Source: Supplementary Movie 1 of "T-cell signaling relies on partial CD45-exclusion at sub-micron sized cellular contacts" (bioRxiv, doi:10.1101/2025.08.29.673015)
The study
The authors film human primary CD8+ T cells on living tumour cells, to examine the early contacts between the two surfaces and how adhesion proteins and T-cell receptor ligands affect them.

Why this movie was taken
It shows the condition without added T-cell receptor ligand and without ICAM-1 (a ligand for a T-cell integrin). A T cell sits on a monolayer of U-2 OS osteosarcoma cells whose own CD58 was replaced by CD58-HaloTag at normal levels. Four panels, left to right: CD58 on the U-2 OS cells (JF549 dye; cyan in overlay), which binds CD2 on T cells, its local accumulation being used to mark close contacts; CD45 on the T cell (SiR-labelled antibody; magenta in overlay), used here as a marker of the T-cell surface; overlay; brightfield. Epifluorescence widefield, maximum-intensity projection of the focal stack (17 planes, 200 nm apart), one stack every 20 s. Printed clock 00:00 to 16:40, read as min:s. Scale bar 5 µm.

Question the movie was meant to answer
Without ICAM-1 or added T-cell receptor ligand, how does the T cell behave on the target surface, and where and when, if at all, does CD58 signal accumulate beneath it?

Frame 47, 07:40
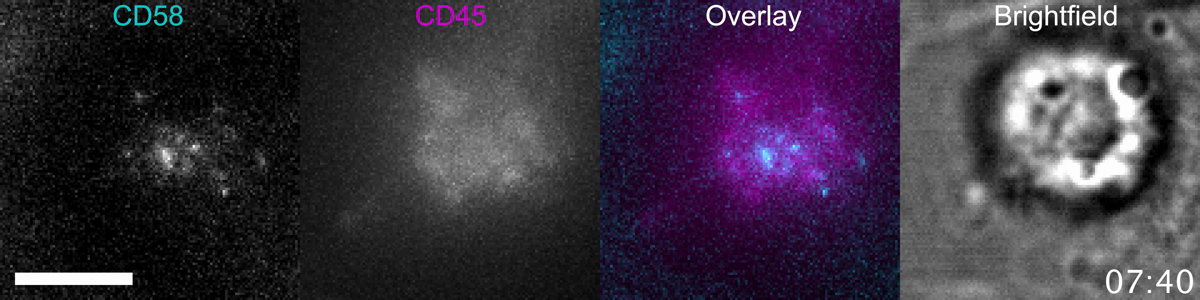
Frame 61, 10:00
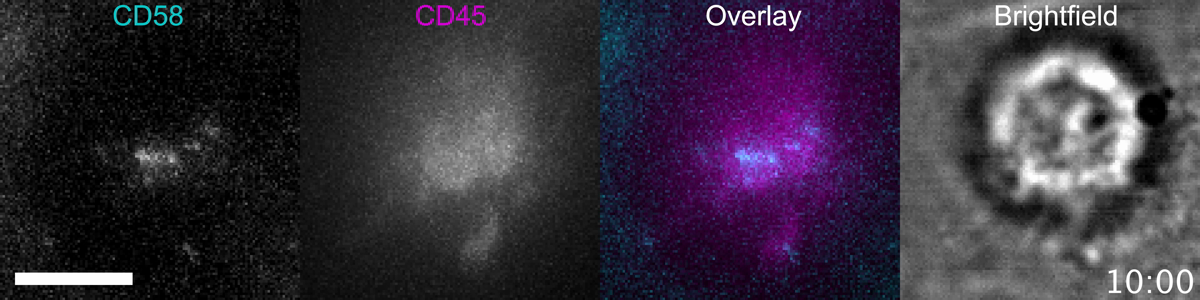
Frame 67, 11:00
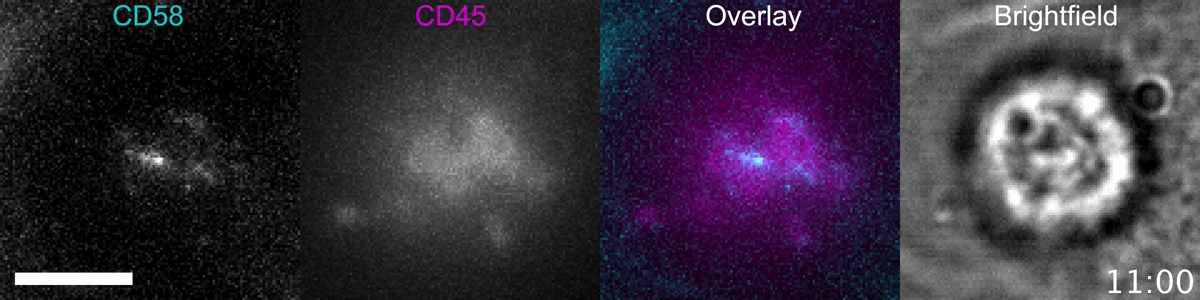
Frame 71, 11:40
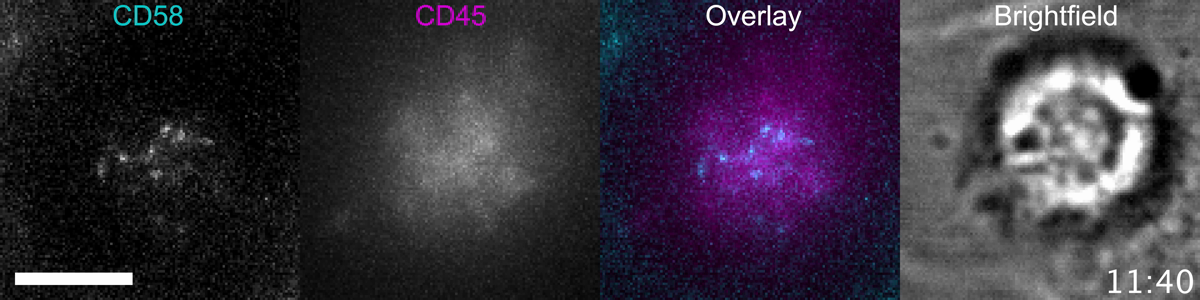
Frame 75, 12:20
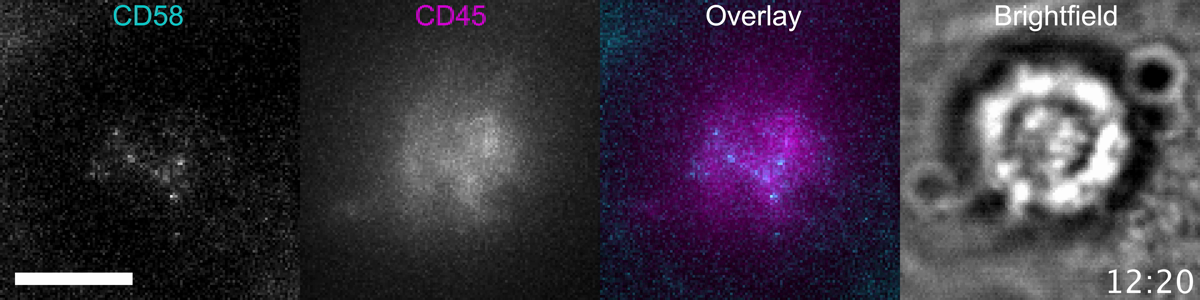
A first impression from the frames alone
The brightest CD58 spot disperses and re-forms at almost exactly the same target position. Seen: the dominant CD58 spot at 09:00 loosens at 09:20 and is a streak at 10:00. It is compact again at 10:20 and 10:40 and brightest in the same place at 11:00, all within a few tenths of a micrometre by eye. Strong signal also lay close by at 02:20 and 05:40. Meanwhile the T-cell body and CD45 outline move by more than this. Inference: the site may be fixed by the target, for example a gap in the glycocalyx, a stable fold or a CD58-anchored patch. Alternatively, a T-cell microvillus may stay anchored there and grip again. The notes describe a persistent zone; return to a nearly point-like site is a stronger claim.

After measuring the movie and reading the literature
Adhesion patch under T cell loosens, then tightens
Once, under one filmed T cell, the brightest patch of the adhesion protein CD58 on a tumour cell loosened and tightened again within about 0.2 micrometres of the same spot, but the patch never went away in between, so this looks like one lasting contact changing shape rather than a contact lost and rebuilt at a special site.

First, what could not be tested or came out against the claim. No feature of the tumour cell could be tracked well enough to say whether it fixes the place. A search for tight-loose-tight events found one in this movie, returning within 0.19 µm, and two in Movie 5, neither within 0.2 µm (0.45 and 1.27 µm). Defining events by brightness, none of five here returned within 0.2 µm.

A T cell rests on a tumour cell that carries fluorescent CD58 but no ICAM-1 and no added T-cell receptor ligand. The first reader saw the dominant spot fall apart and re-form in place. The file holds 51 separate stacks, each shown twice.

The return in position is real for this one event. The brightest spots at 10:20, 10:40 and 11:00 lie 0.09 to 0.18 µm from that at 09:00. The half-maximum area grows from 0.45 to 0.97 µm2 at 10:00, a 1.9 µm streak, and shrinks to 0.29 µm2 at 10:20. By 11:00 it is elongated and dimmer.

The implied disappearance does not hold. CD58 there stays at about half or more of its 09:00 level, and the total within 1 µm is nearly kept while the spot loosens. The spot belongs to a zone, about a micrometre wide, that carries the brightest CD58 in nearly every stack from about 05:20 to 11:00 and is then lost. Bright spots at 02:40 and 05:40 are 0.66 and 0.36 µm away.

Random placement in the footprint is rejected, which shows only that a zone exists. Against the scatter inside the zone, the four positions are unusually close (p=0.001); after allowing for picking the best such sequence, p is 0.095. The point-like claim is not established.

Between 09:00 and 11:00 the spot is steadier in the image than relative to the T-cell body or CD45 outline (0.16 against 0.38 and 0.51 µm). A T cell tethered at one contact while its body sways would look the same.

A lasting dominant zone appears in Movie 5, also without ICAM-1 but with ligand; in Movie 2, with ICAM-1, there are many spots.

The paper reports confined, transient puncta and plots size, number and scanned area, not return to a site; its figure of this cell stops at 240 s, and Figs S1, S4 and S5 add nothing on it. Persistent CD58-stabilised contacts without receptor signalling are published on bilayers. What is left as new is one change of shape in one such contact on a living cell. Its cause, CD2 binding, microvilli or the target surface, is untested.

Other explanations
1. Site fixed by the target (glycocalyx gap, fold, CD58 patch), about 8%. The needed test, position against target landmarks, could not be run: CD58 edge haze stack-to-stack correlation 0.03-0.18, brightfield unreliable; there is no image before landing, no glycocalyx, actin or generic membrane channel. For: in 09:00-11:00 the spot scatters less in the image (median 0.16 µm) than relative to brightfield body (0.38) or CD45 outline (0.51); a weak short-range excess of returning peaks after gaps in all three movies (ratios 1.07-2.02). Against: body and CD45 centroids are noisy; a T cell tethered at one contact gives the same; over 05:20-11:00 the difference is smaller (0.34 against 0.53 and 0.50), with vertical steps of spot and body correlating 0.48; exact return did not recur in Movie 5.
2. An anchored microvillus or the T cell's own contact axis gripping again, about 10%: compatible with everything; no microvillus is resolved.
3. Chance within a zone plus selection of the best interval: fairly likely as the reason for the exact 0.2 µm match (p=0.095; 0 of 5 by the brightness definition); about 7% as sole account.
4. Artefact: hot pixel excluded (site signal falls to 12-43 at other times); duplicates removed; saturation 0-16 display pixels in 09:00-11:00. Some blur change cannot be excluded in projected widefield, but the 10:00 streak holds separate peaks.

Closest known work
Nearest: PMC10036606 (opened; same group): CD58-marked close contacts on bilayers persist without TCR signalling; kymographs show persistent CD58 spots; maximum CD58 intensity correlates with track length (r=0.75). Same: persistent CD58 contact without agonist signalling. Differs: flat bilayer with model glycocalyx, largely Jurkat line; no loosen-and-tighten cycle in the passages read. Left as new: one such shape cycle on a living target, in one cell.
PMC8222282 (opened): persistent T-B contacts carried by moving microvilli; no CD58, no site return in passages read.
PMC5821895 (opened): growth of microvillar contacts on coated glass; no return in passages read.
PMC11969063 (opened): review; passages read have no site reuse.
Searches gave no paper on exact return to a target-cell site.

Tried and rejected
Against a special return site: event search, 0 of 2 in Movie 5 and 0 of 5 by brightness in this movie within 0.2 µm; selection-corrected p=0.095; pooled return after a 40 s gap 1.07 in this movie, and returns (1.85 at 60 s, 2.02 at 200 s) comparable in Movies 2 and 5; counts overlap and are not independent.
Against my reading of mere persistence: within-zone p=0.001 and 0.006 before selection; the tightest positions are closer than the zone's scatter; brightest-spot autocorrelation in the zone is weak (0.15 and 0.42), so it is not a smoothly moving single spot.
Not usable: drift from CD58 haze or brightfield; first brightfield centroid, replaced by ring fit. Footprint randomisation shows only that a zone exists. CD45 at the spot 0.99-1.12 of surround: no depletion resolvable in projected widefield.
Event thresholds (area up to 0.46 µm2 tight, from 0.64 µm2 loose) were chosen after seeing this event, which favours it.

